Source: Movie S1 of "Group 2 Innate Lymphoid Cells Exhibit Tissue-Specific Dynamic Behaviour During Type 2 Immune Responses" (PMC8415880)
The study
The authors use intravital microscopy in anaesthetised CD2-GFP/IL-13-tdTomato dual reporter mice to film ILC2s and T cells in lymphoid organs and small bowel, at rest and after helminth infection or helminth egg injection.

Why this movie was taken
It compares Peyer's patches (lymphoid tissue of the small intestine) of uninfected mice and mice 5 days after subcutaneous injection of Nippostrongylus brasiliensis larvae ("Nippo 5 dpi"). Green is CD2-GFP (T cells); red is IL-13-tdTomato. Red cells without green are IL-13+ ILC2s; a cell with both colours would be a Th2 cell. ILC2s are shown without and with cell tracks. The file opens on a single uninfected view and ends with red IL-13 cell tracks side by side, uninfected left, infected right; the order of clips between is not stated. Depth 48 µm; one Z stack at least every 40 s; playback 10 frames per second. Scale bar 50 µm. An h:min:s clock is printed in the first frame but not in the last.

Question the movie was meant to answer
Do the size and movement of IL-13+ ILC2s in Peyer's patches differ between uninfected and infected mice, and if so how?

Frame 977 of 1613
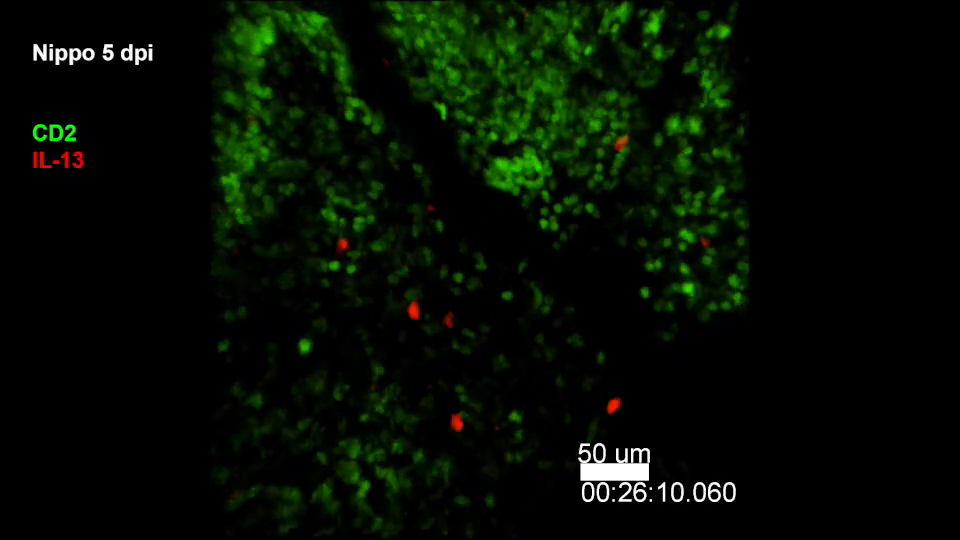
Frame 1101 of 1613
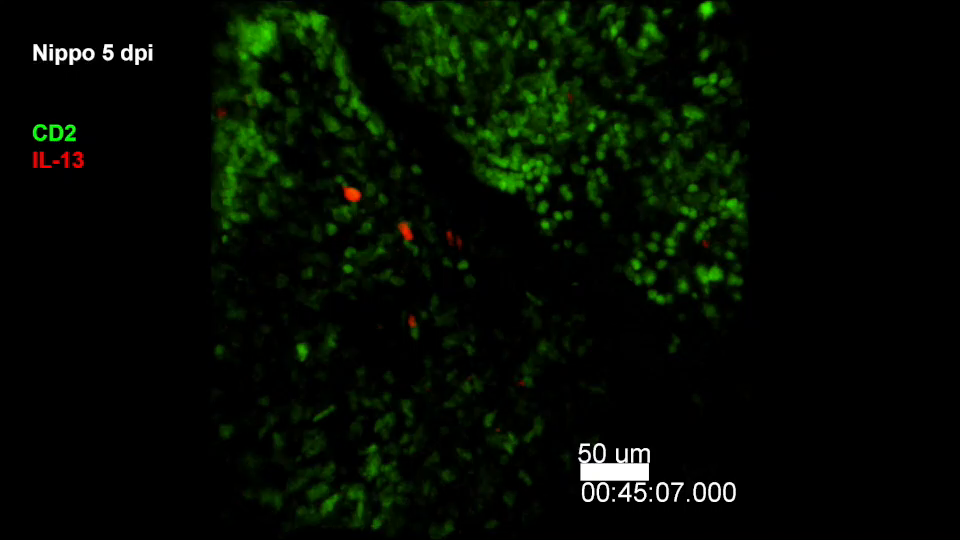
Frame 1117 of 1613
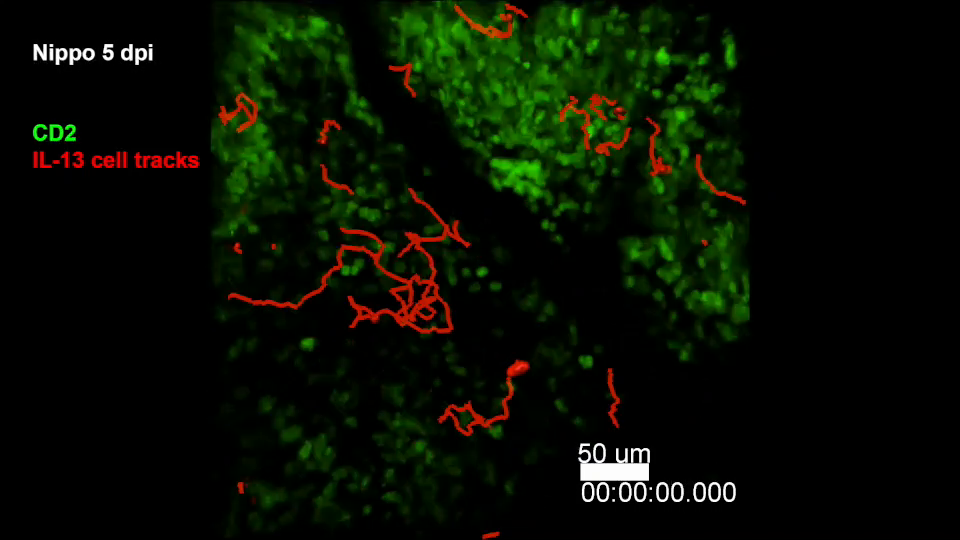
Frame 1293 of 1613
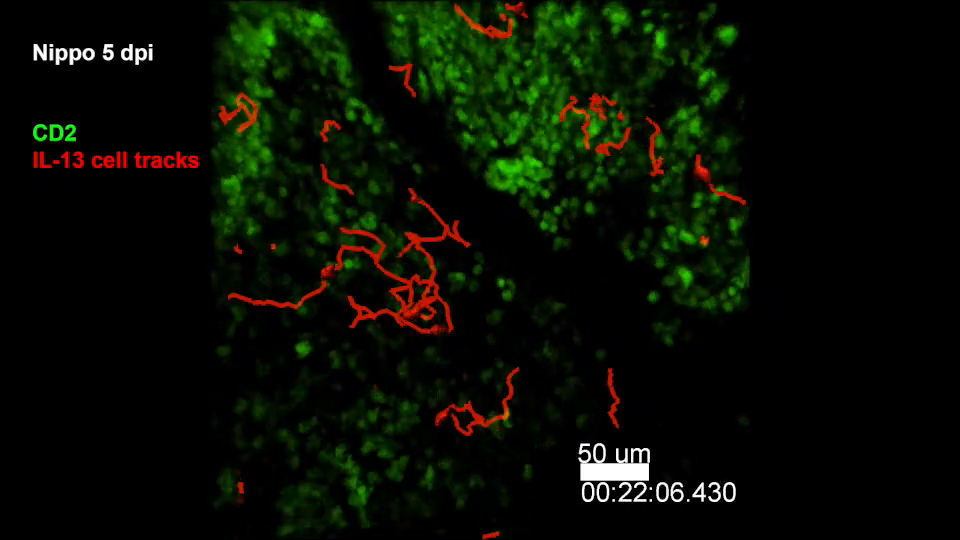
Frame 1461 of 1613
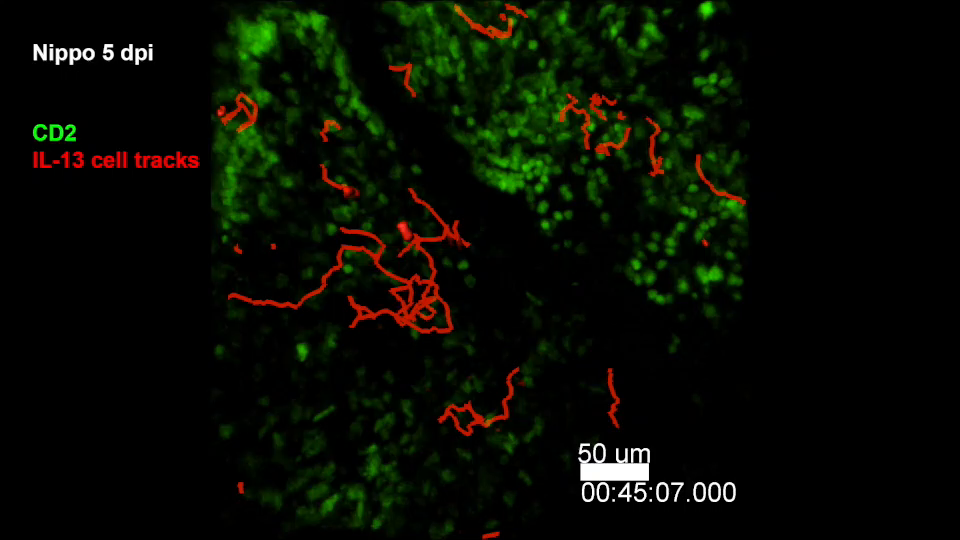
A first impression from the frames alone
Several ILC2s repeatedly search one roughly 70 µm area. Frames: many winding IL-13 tracks overlap in a small area, with turns and revisits, and two to four IL-13+ bodies are there at once between about 12 and 36 minutes. Much neighbouring tissue at the same depth has few or no tracks. Established: chemokines, stromal scaffolds and antigen-presenting cells can confine lymphocyte crawling. Inference: an unlabelled local niche may hold or recall ILC2s after infection. Chance overlap of random walks and broken tracks remain possible.

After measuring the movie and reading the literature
Overlapping immune-cell paths, not shown to be a niche
In one infected gut lymphoid patch, the paths of about three IL-13-producing innate cells overlap in a small area, mostly through one long-lived wandering cell, and once broken tracks are joined the overlap is not clearly more than independent wandering would give.

After worm infection the Peyer's patch holds more, faster IL-13+ ILC2s. The first reader saw many paths tangled in one roughly 70 µm area and asked whether something there holds or recalls the cells.

The tangle is visible in the red cells and in the authors' tracks, and drift of at most about 3 µm cannot make it. But the cast is about three cells in one movie. In the densest 35 µm-radius disc, one long-lived cell provides 85 of 146 cell-timepoints; a second, apparently one cell broken into track pieces, provides most of the rest; a third passes through on a 151 µm journey. Three or more tracks overlap for only 11-18 of 101 time points.

Does this exceed chance? Some results say yes. With tracks left broken, independent walkers from the real starts seldom match it (global p 0.001), and three at once stays unusual even after joining the pieces (p 0.008-0.046). But the broken pieces count one cell as several walkers that already start inside the area (inference). Once joined, the global test over six measures gives p 0.086-0.12. Scattering the real tracks at random gives similar crowding (p 0.36), and the dominant cell is no more confined than its own random walk. Steps lean toward the centre, but not significantly from real starts (p 0.09-0.12). The two residents do not steer together.

The test is limited. On joined tracks it catches a strong attractor in 53-70% of runs and a moderate one in 14-17%. A strong attractor also did not reproduce the three-at-once excess, so that excess does not point to this kind of niche. A weak niche is therefore unproven, not disproved. Depth is projected away, and permissive tissue beside the dark channel is an untested alternative.

Drawn tracks in lymph nodes, infected bowel and the uninfected patch show no excess crowding, by a test that merges crossing tracks and is weak. No second infected Peyer's patch time-lapse exists here to test repetition.

The source paper plots the field in Figure 2A but recentres tracks for analysis and does not discuss revisiting. The other opened papers describe ILC2 positions in lymph nodes and around vessels, not this behaviour. I conclude that overlap is visible, chance among about three walkers is its likeliest cause, and the niche reading is not supported.

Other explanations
Local niche or attractant holding ILC2s: about 15%. For: three-at-once p 0.008-0.046 on joined tracks; inward bias is positive. Against: joined global p 0.086-0.12; dominant cell unconfined; one cell leaves after 151 µm; no source labelled.
Permissive geometry (cells crawl where imaged tissue lies beside the dark channel): about 15%. For: tangle borders the dark channel and green is dim below it. Against: IL-13 tracks also run in dense green areas. Untested; may combine with chance.
ILC2-ILC2 attraction: about 4%. For: the two residents were under 15 µm apart at 22% of shared time points, and 22-28 µm apart for about 11 min. Against: velocities uncorrelated (mean cosine -0.06; shift-null range -0.27 to 0.33).
Drift or segmentation artefact making the bodies: about 1%. Overlap of cells at different depths in the projection remains open under every rival.

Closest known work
PMC8415880 (opened; source and nearest): same movie and tracks, faster and straighter ILC2s; no test of local revisiting. What is left as new is only that untested overlap of about three cells.
PMC4354100 (opened, passages): ILC2s beside ILC3s in interfollicular spaces of mesenteric lymph nodes; fixed sections, another organ.
PMC10026507 (opened, passages; review): ILC2s in perivascular cuffs with IL-33-producing stromal cells; no Peyer's patch movement in passages read.
PMC4755752 (abstract opening only): stromal lysophosphatidic acid drives confined T-cell motility in lymph nodes; different cell.
PMC6719433 (abstract opening only): stromal niche for adipose ILC2s.
PMC13506346 (abstract opening only): Peyer's patch M-cell niche for ILC3s.
My 8 searches found no live ILC2 revisiting of one Peyer's patch area; that is weak evidence of absence.

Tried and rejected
A check returned no output; rerun as a check. A check's infected-patch p 0.94 is not used because the tangle merged into one component. The green-derived mask omits dim tissue and includes scale-bar text, affecting random-placement nulls; real-start walks do not use it. Cell identities near time points 72-80 may swap. A body parts from the large cell around frames 922-934, but a small cell had approached it at frames 886-910, so merging and parting fits better than division. Depth could not be recovered.

